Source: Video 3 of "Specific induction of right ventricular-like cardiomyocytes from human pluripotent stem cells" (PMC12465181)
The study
The authors differentiate human pluripotent stem cells into heart muscle cells with a small-molecule protocol (GSK3β inhibition with CHIR99021, then Wnt inhibition with IWP2). They change signalling on the first day with insulin or BMP receptor inhibitors such as dorsomorphin, and compare the resulting cells with controls.

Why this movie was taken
It is the control of a pair; the companion movie shows cells given dorsomorphin on day 0. The cells here are control cardiomyocytes from human induced pluripotent stem cells, probably the authors' own line from a healthy male donor (line not stated for this movie). It is a single panel of transmitted light that looks like phase contrast, with no fluorescent marker. Contraction videos in this study were taken on an Olympus IX71 microscope. Culture day, frame interval, playback speed and scale are not given for this movie; no clock or scale bar is seen in the first and last frames.

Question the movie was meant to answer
Do the control cells move on their own and, if so, where in the field, how often and how regularly?

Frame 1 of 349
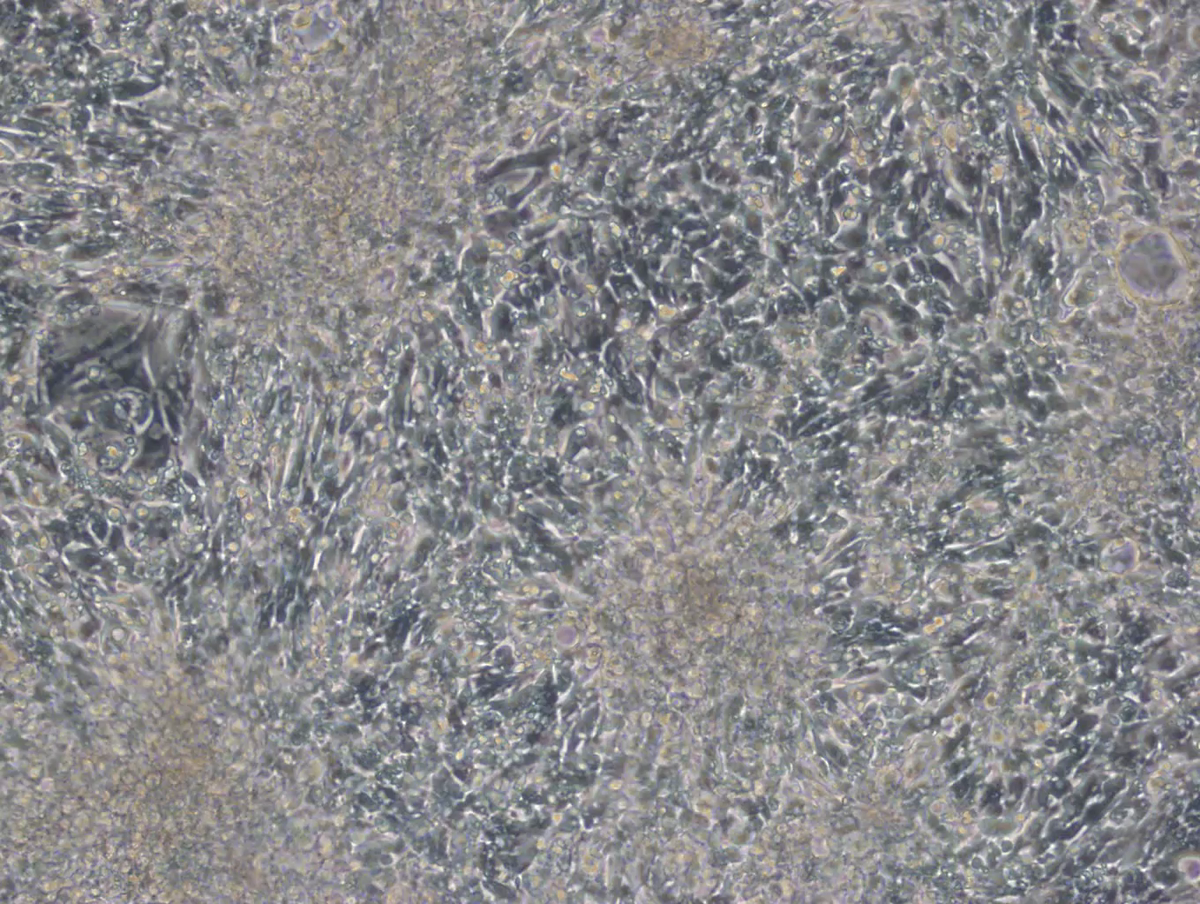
The culture is a dense human iPSC-derived cardiac sheet, made by switching Wnt signalling on with CHIR99021 to drive mesoderm and then off with IWP2 to steer it toward heart muscle. Cells have piled up into several thick, granular mounds, and between them lie thinner stretches where elongated cells run side by side in locally aligned tracts. Rounded, refractile bodies scattered on top are probably dead or loosely attached cells, common in this protocol. Without a marker, shape alone cannot separate cardiomyocytes from the stromal cells that usually accompany them.

In immature cardiomyocytes generally, pacemaker currents and calcium cycling trigger spontaneous action potentials; calcium entry and release from the sarcoplasmic reticulum activate the sarcomeres, and gap junctions pass excitation to neighbours. A well-coupled sheet therefore twitches together, whereas non-muscle or poorly coupled areas stay still or are dragged passively. The movie asks whether these control cells, which received no dorsomorphin, beat unaided, and where and how regularly.

For now the sheet is confluent and nearly continuous, apart from a sparser patch with a few broad, flattened cells, so contact for electrical and mechanical coupling is plausible. One still cannot show whether the tissue is relaxed or mid-contraction; this frame serves as the reference position.

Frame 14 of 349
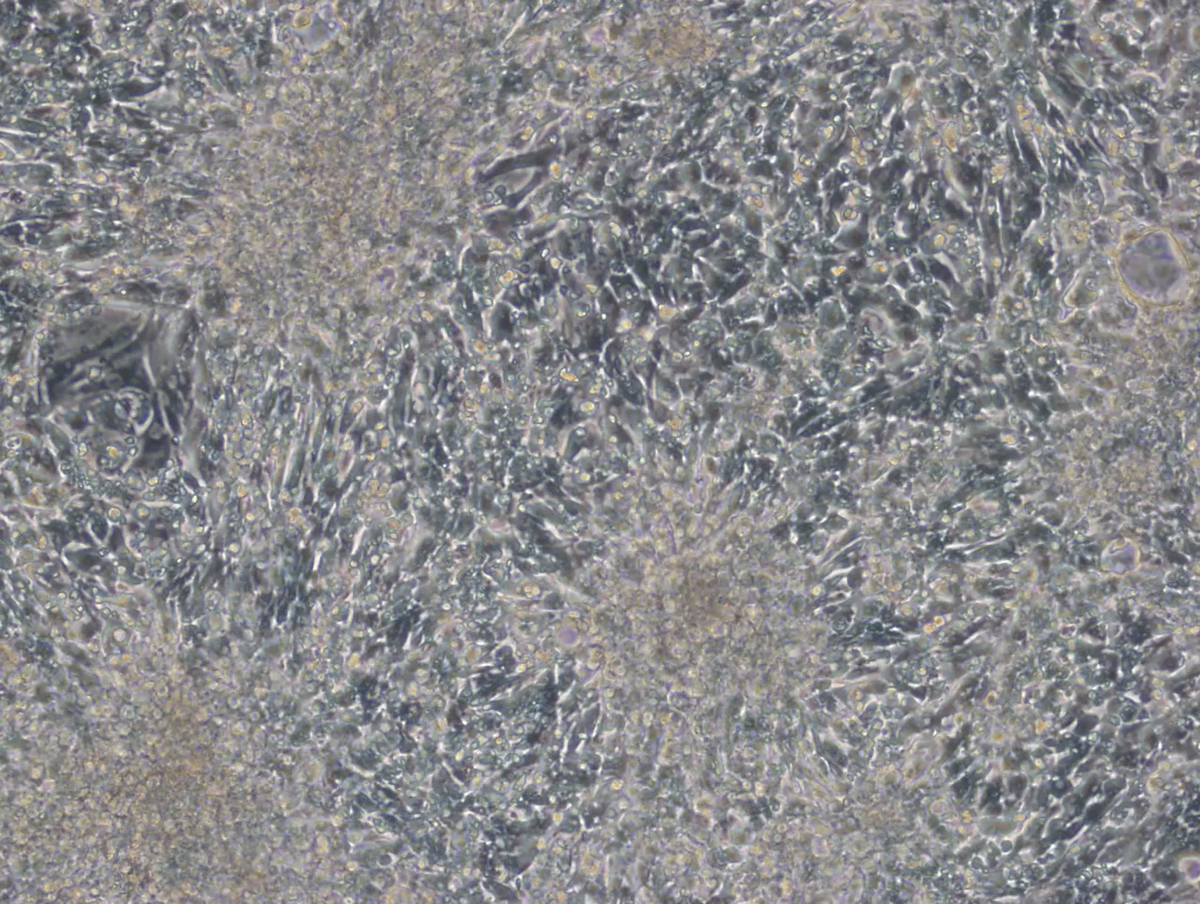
The sheet is already beating: these frames catch tissue contracting and then starting to relax. At frame 2 the flattened cells of the sparse patch are pulled toward the upper-left mound, by about a sixth of a cell width. By frame 14 they have let go of roughly half that distance. Over the same step, cells at the upper edge of the lower-left mound swing toward that mound. Regions move in different directions and detail stays equally sharp, so a stage shift or focus change is an unlikely cause.

The likely cause is spontaneous excitation: calcium rises, sarcomeres shorten, and the compliant patch is stretched by its stronger neighbours before calcium is cleared and the tissue recoils. Frame 1 may therefore already belong to a contraction and may not be the resting position. The picture is unchanged from frame 2 to 13 because the image repeats, so this is not a measure of how long the cells held tension.

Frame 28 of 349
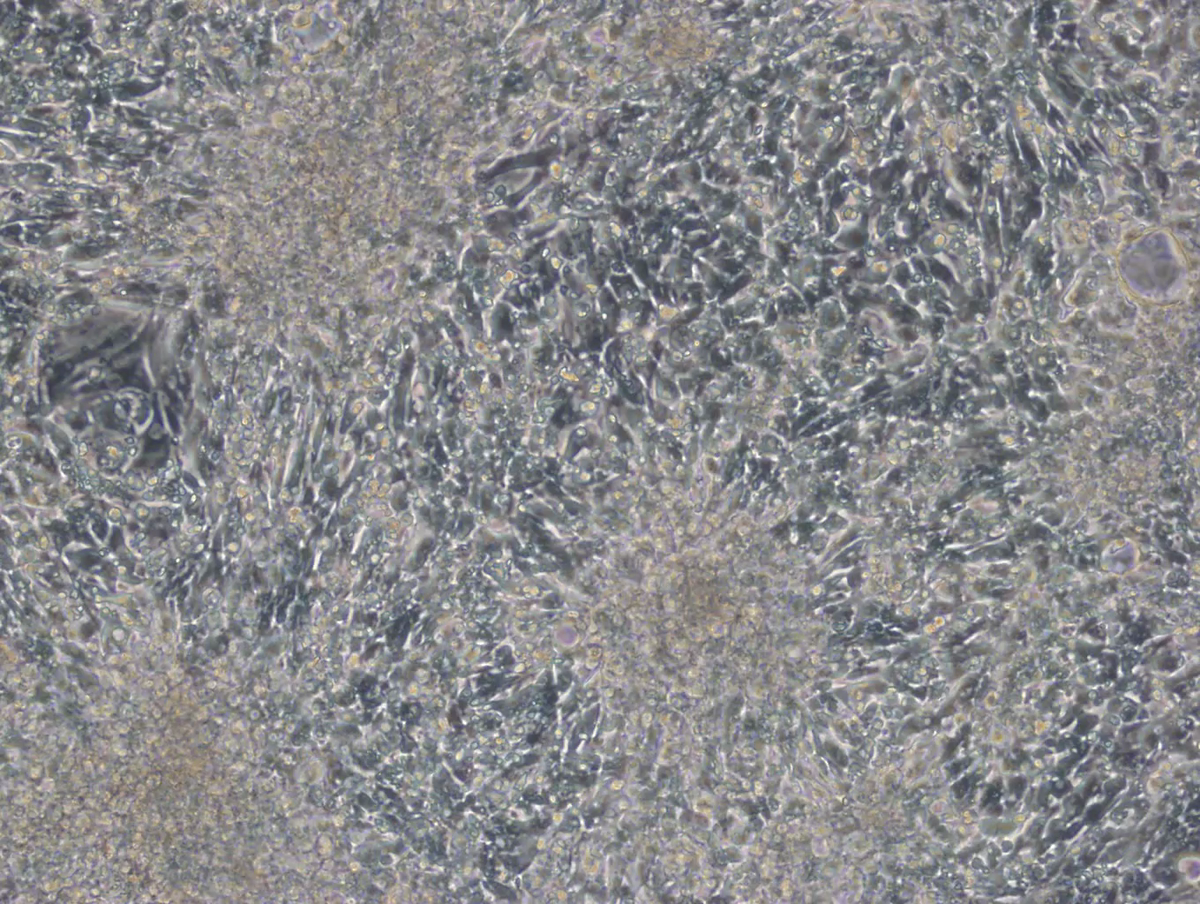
The sheet finishes relaxing and comes to rest. By frame 21 the flattened cells of the sparse patch have returned from the upper-left mound, and the cells at the upper edge of the lower-left mound have drifted back from the mound almost to where they will stay. From there to frame 28 almost nothing moves: mounds, tracts and patch hold their positions to well under a tenth of a cell width.

This is what mechanical diastole looks like. The cells have probably pumped calcium back into the sarcoplasmic reticulum and extruded the rest, cross-bridges have detached, and stretched matrix and neighbours have pulled the layer back to its resting shape. In immature human cardiomyocytes generally, a slow pacemaker depolarisation during such a pause brings the leading cells back to threshold; voltage is not visible here. The stillness also gives a resting reference against which the next contraction can be judged. One cycle gives no rate, and it does not yet separate muscle from passive tissue.

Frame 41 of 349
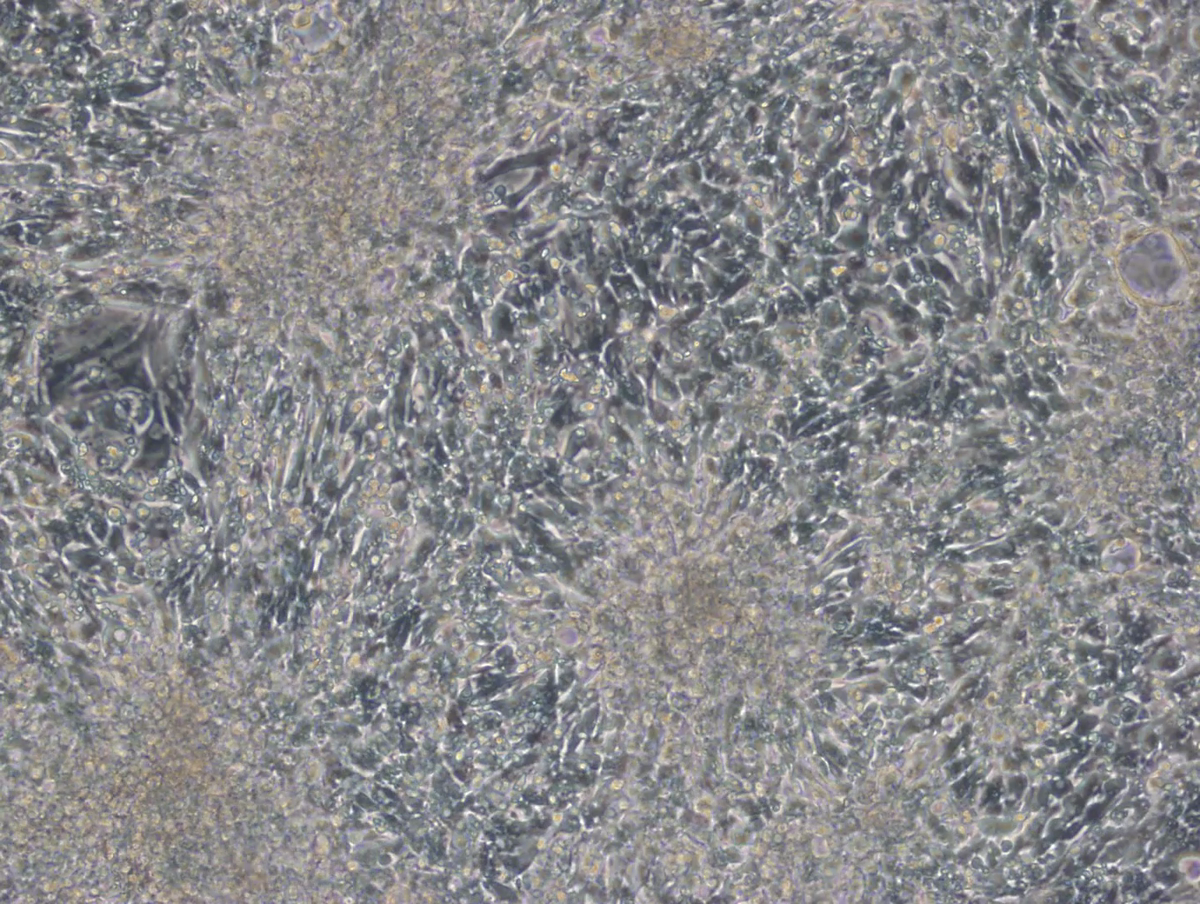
The sheet contracts at frame 34, and the movement is widespread rather than confined to the sparse patch. The patch cells are drawn toward the upper-left mound, cells at the upper edge of the lower-left mound move outward into the adjoining tract, and the tracts beyond the upper-left mound and on the far side of the central mound shift too. Movements are at most about a fifth of a cell width, in locally different directions, with no change in sharpness, so focus or drift cannot account for them.

A pacemaking group has probably fired and excitation has spread through gap junctions, so many cells shorten within the time between two images. By frame 40 the lower-left edge has swung back past its resting position toward its mound, while the patch is still mostly pulled. The regions are thus not in step mechanically: some have already relaxed while others still hold. The flattened cells look like passive strain gauges stretched by neighbouring muscle.

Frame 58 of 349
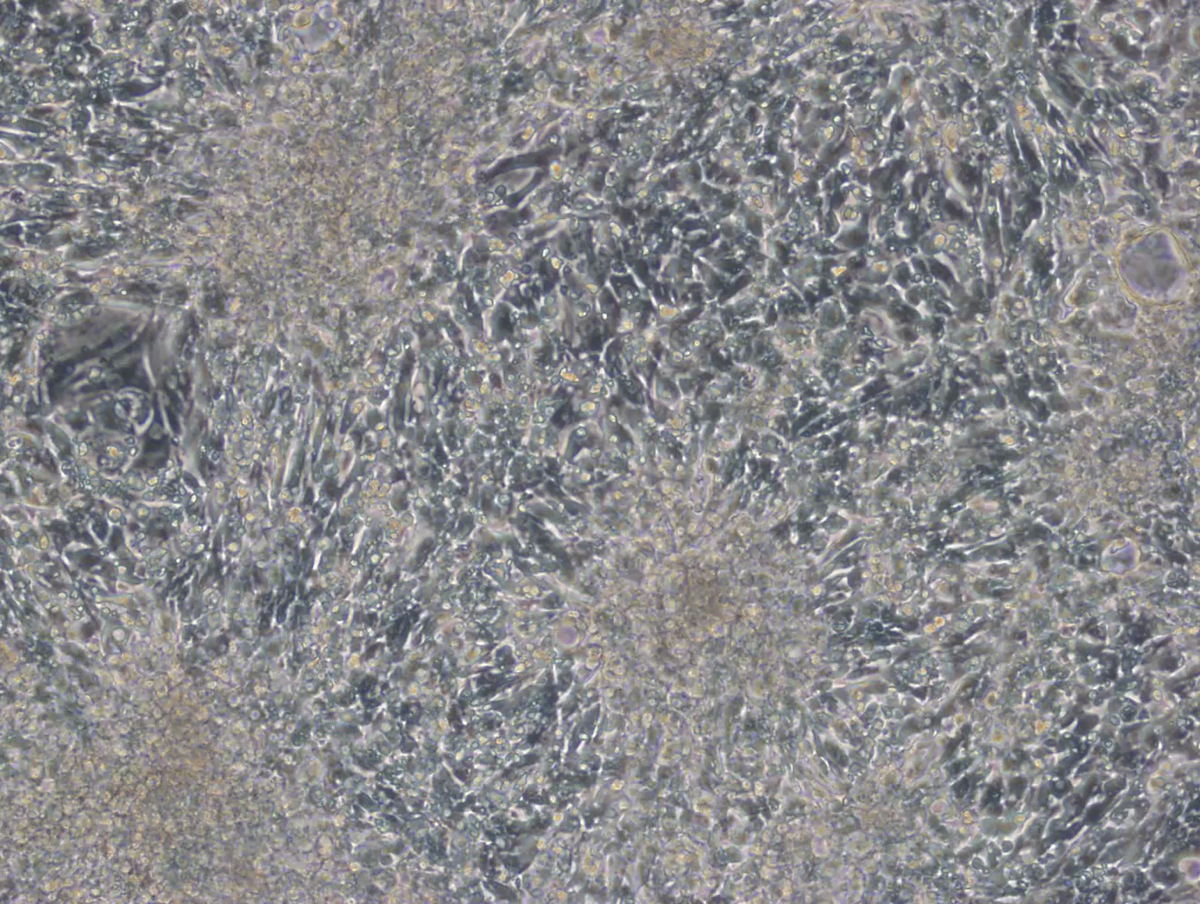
The sheet relaxes at frame 46 and then rests. The flattened cells of the sparse patch, still mostly pulled toward the upper-left mound up to frame 45, return to their resting position, and the cells at the edge of the lower-left mound come back from their swing toward that mound. From about frame 53 to 58 the whole layer is still again.

This completes a second cycle of pull and return, which fits muscle twitching far better than drift. Relaxation would reflect calcium being pumped back into the sarcoplasmic reticulum and out of the cells, so that cross-bridges detach and stretched matrix and neighbours recoil. The patch let go only after the lower-left edge had already reversed, so force seems to last longer around the upper-left mound than in the tract. The picture renews only about every six frames, so these times are coarse; two cycles suggest repetition but not yet a rhythm.

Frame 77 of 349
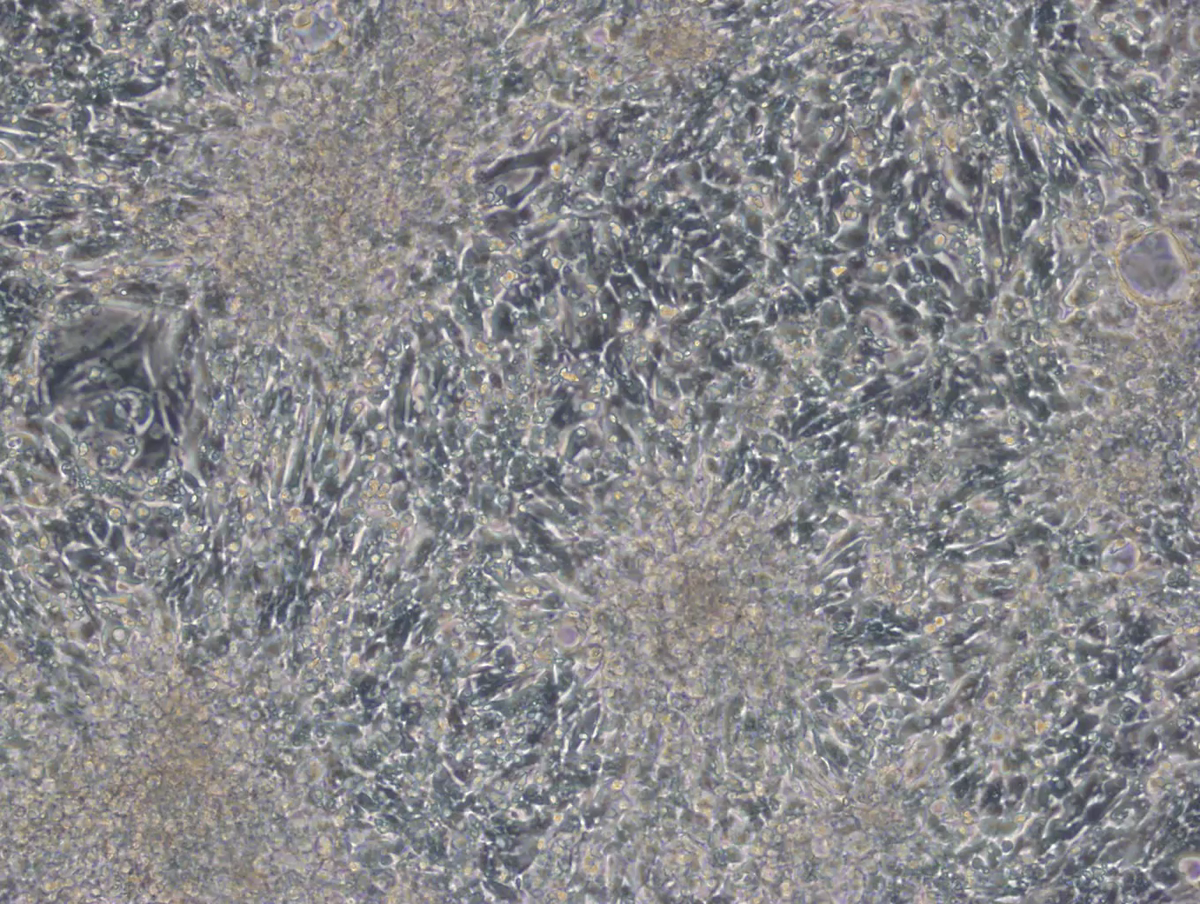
The sheet beats again at frame 59, about 25 frames after the last contraction. Cells at the upper edge of the lower-left mound move outward by about a sixth of a cell width, the tract beyond the upper-left mound shortens its spacing, and the sparse patch is pulled toward the upper-left mound. At frame 66 the picture has changed character: the tract and mound-edge cells have already swung back, while the upper-left mound draws inward and keeps the patch stretched. By frame 72 the patch is released, and the layer is at rest to frame 77.

Each beat therefore has two mechanical stages. The thinner tissue seems to shorten first and stretch the mounds, and the mounds then pull in as the tracts relax. Thick, multilayered muscle that holds tension longer could explain this, as could cells with longer action potentials. With contractions near frames 34 and 59, a spontaneous rhythm now looks likely.

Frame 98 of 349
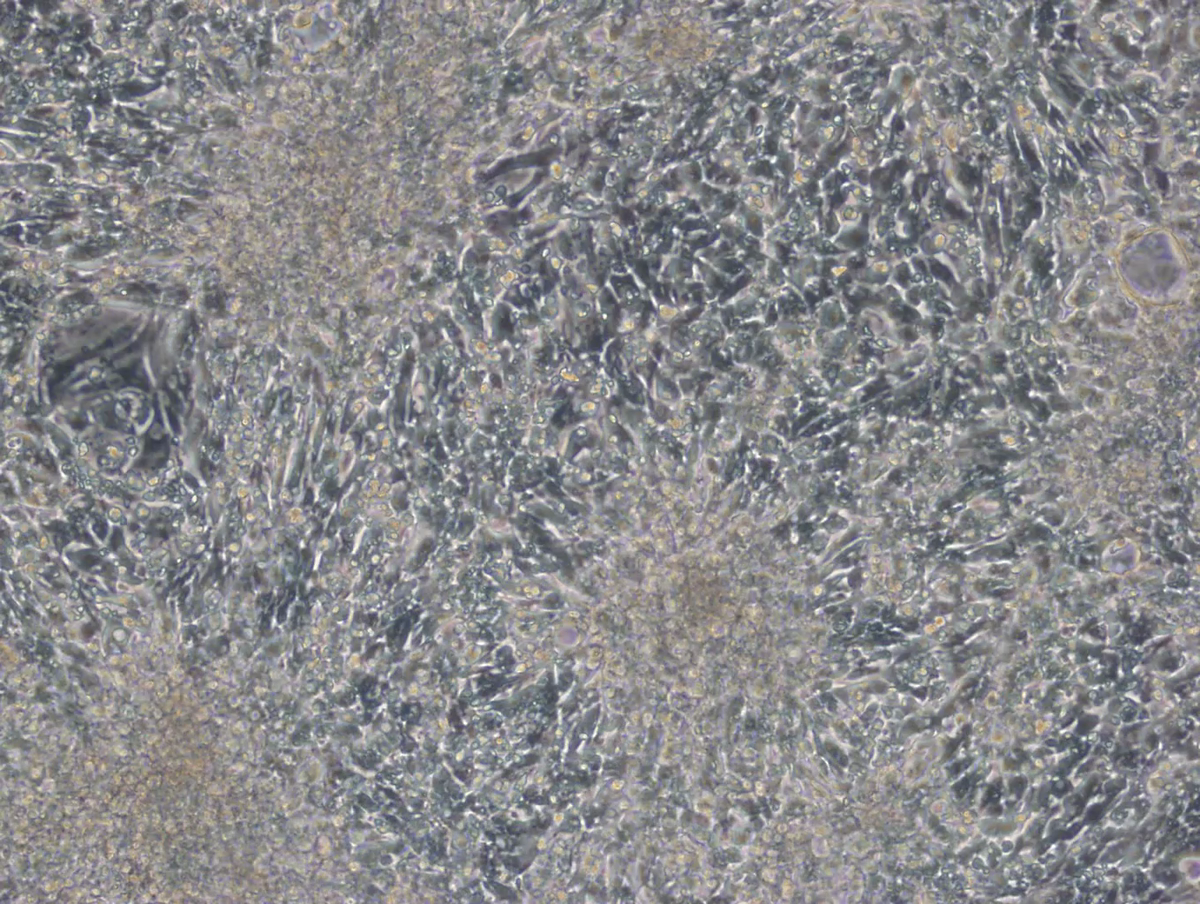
The sheet contracts strongly at frame 85, after resting from frame 78 to 84. The tracts and the edge of the lower-left mound make their largest excursion so far, about a fifth of a cell width, and most of the field moves measurably. At frame 91 the tracts have recoiled, the upper-left and central mounds draw inward, and the flattened patch cells reach their greatest stretch. By frame 98 the patch has mostly let go.

Contractions at 34, 59 and 85 are about 25 to 26 frames apart, as expected if a pacemaking group of cardiomyocytes reaches threshold at a steady pace and gap junctions carry each impulse across the sheet. The same order of events returns each time, with the tracts first and the mounds later, so the mechanics are stereotyped and not random drift. Patch cells widen rather than shorten, which fits passive, possibly non-muscle cells stretched between contracting regions, although no marker here can confirm that.

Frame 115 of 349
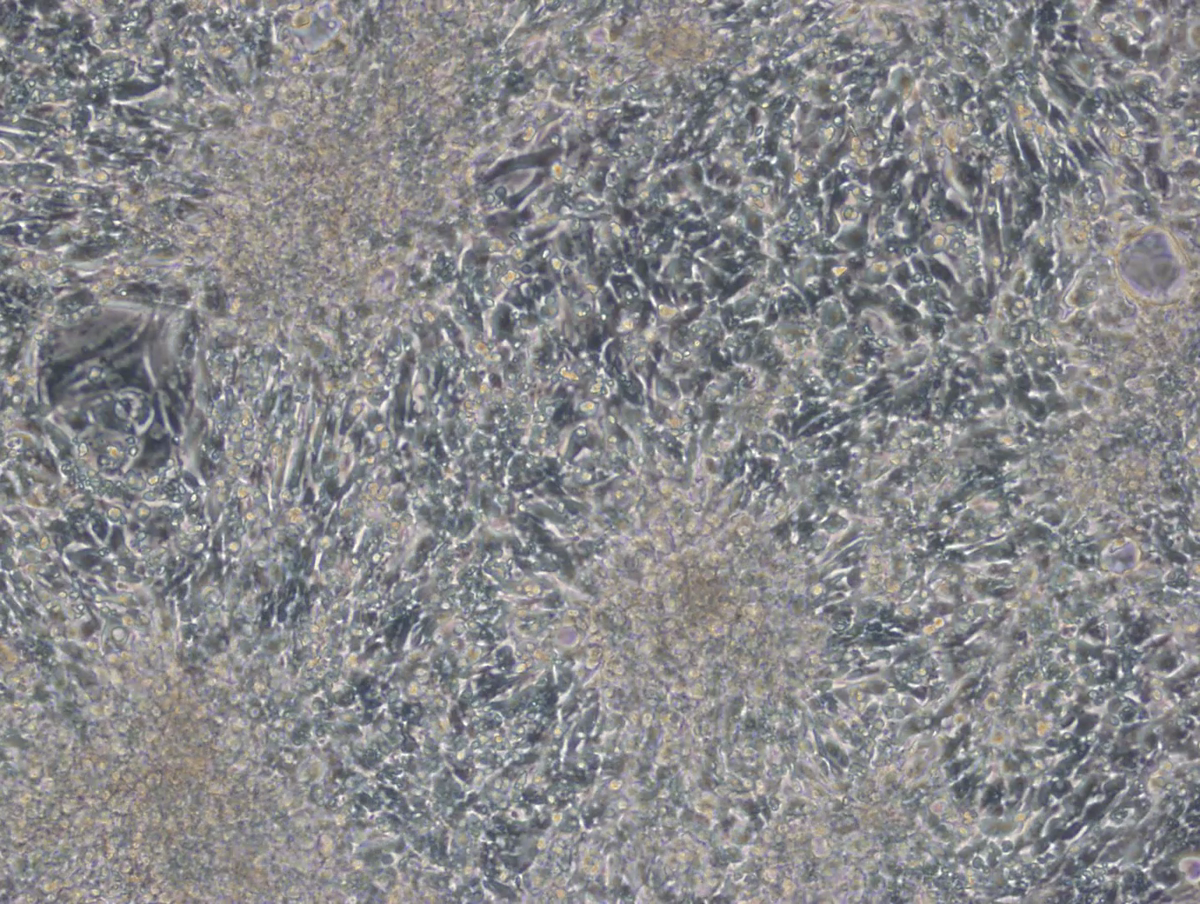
The sheet completes its relaxation, rests from about frame 104, and contracts again at frame 110. At 110 the tracts and the edge of the lower-left mound have moved nearly as far as before, but the sparse patch is only about half stretched and the upper-left mound has not yet drawn in. These frames have caught the contraction early.

This snapshot strengthens the idea of two stages: the aligned cells between mounds shorten first, and the force around the upper-left mound builds later. In other human iPSC-derived sheets too, mechanical contraction did not necessarily follow the order of electrical excitation, and excitation-contraction delays varied across the sheet [PMC7511828]. Such differences, or slower force in thicker tissue, could apply here. The contraction comes 25 frames after the last, so four onsets now lie 25 to 26 frames apart. That regularity points to a stable pacemaker, but its position is not visible, and the absolute rate stays unknown.

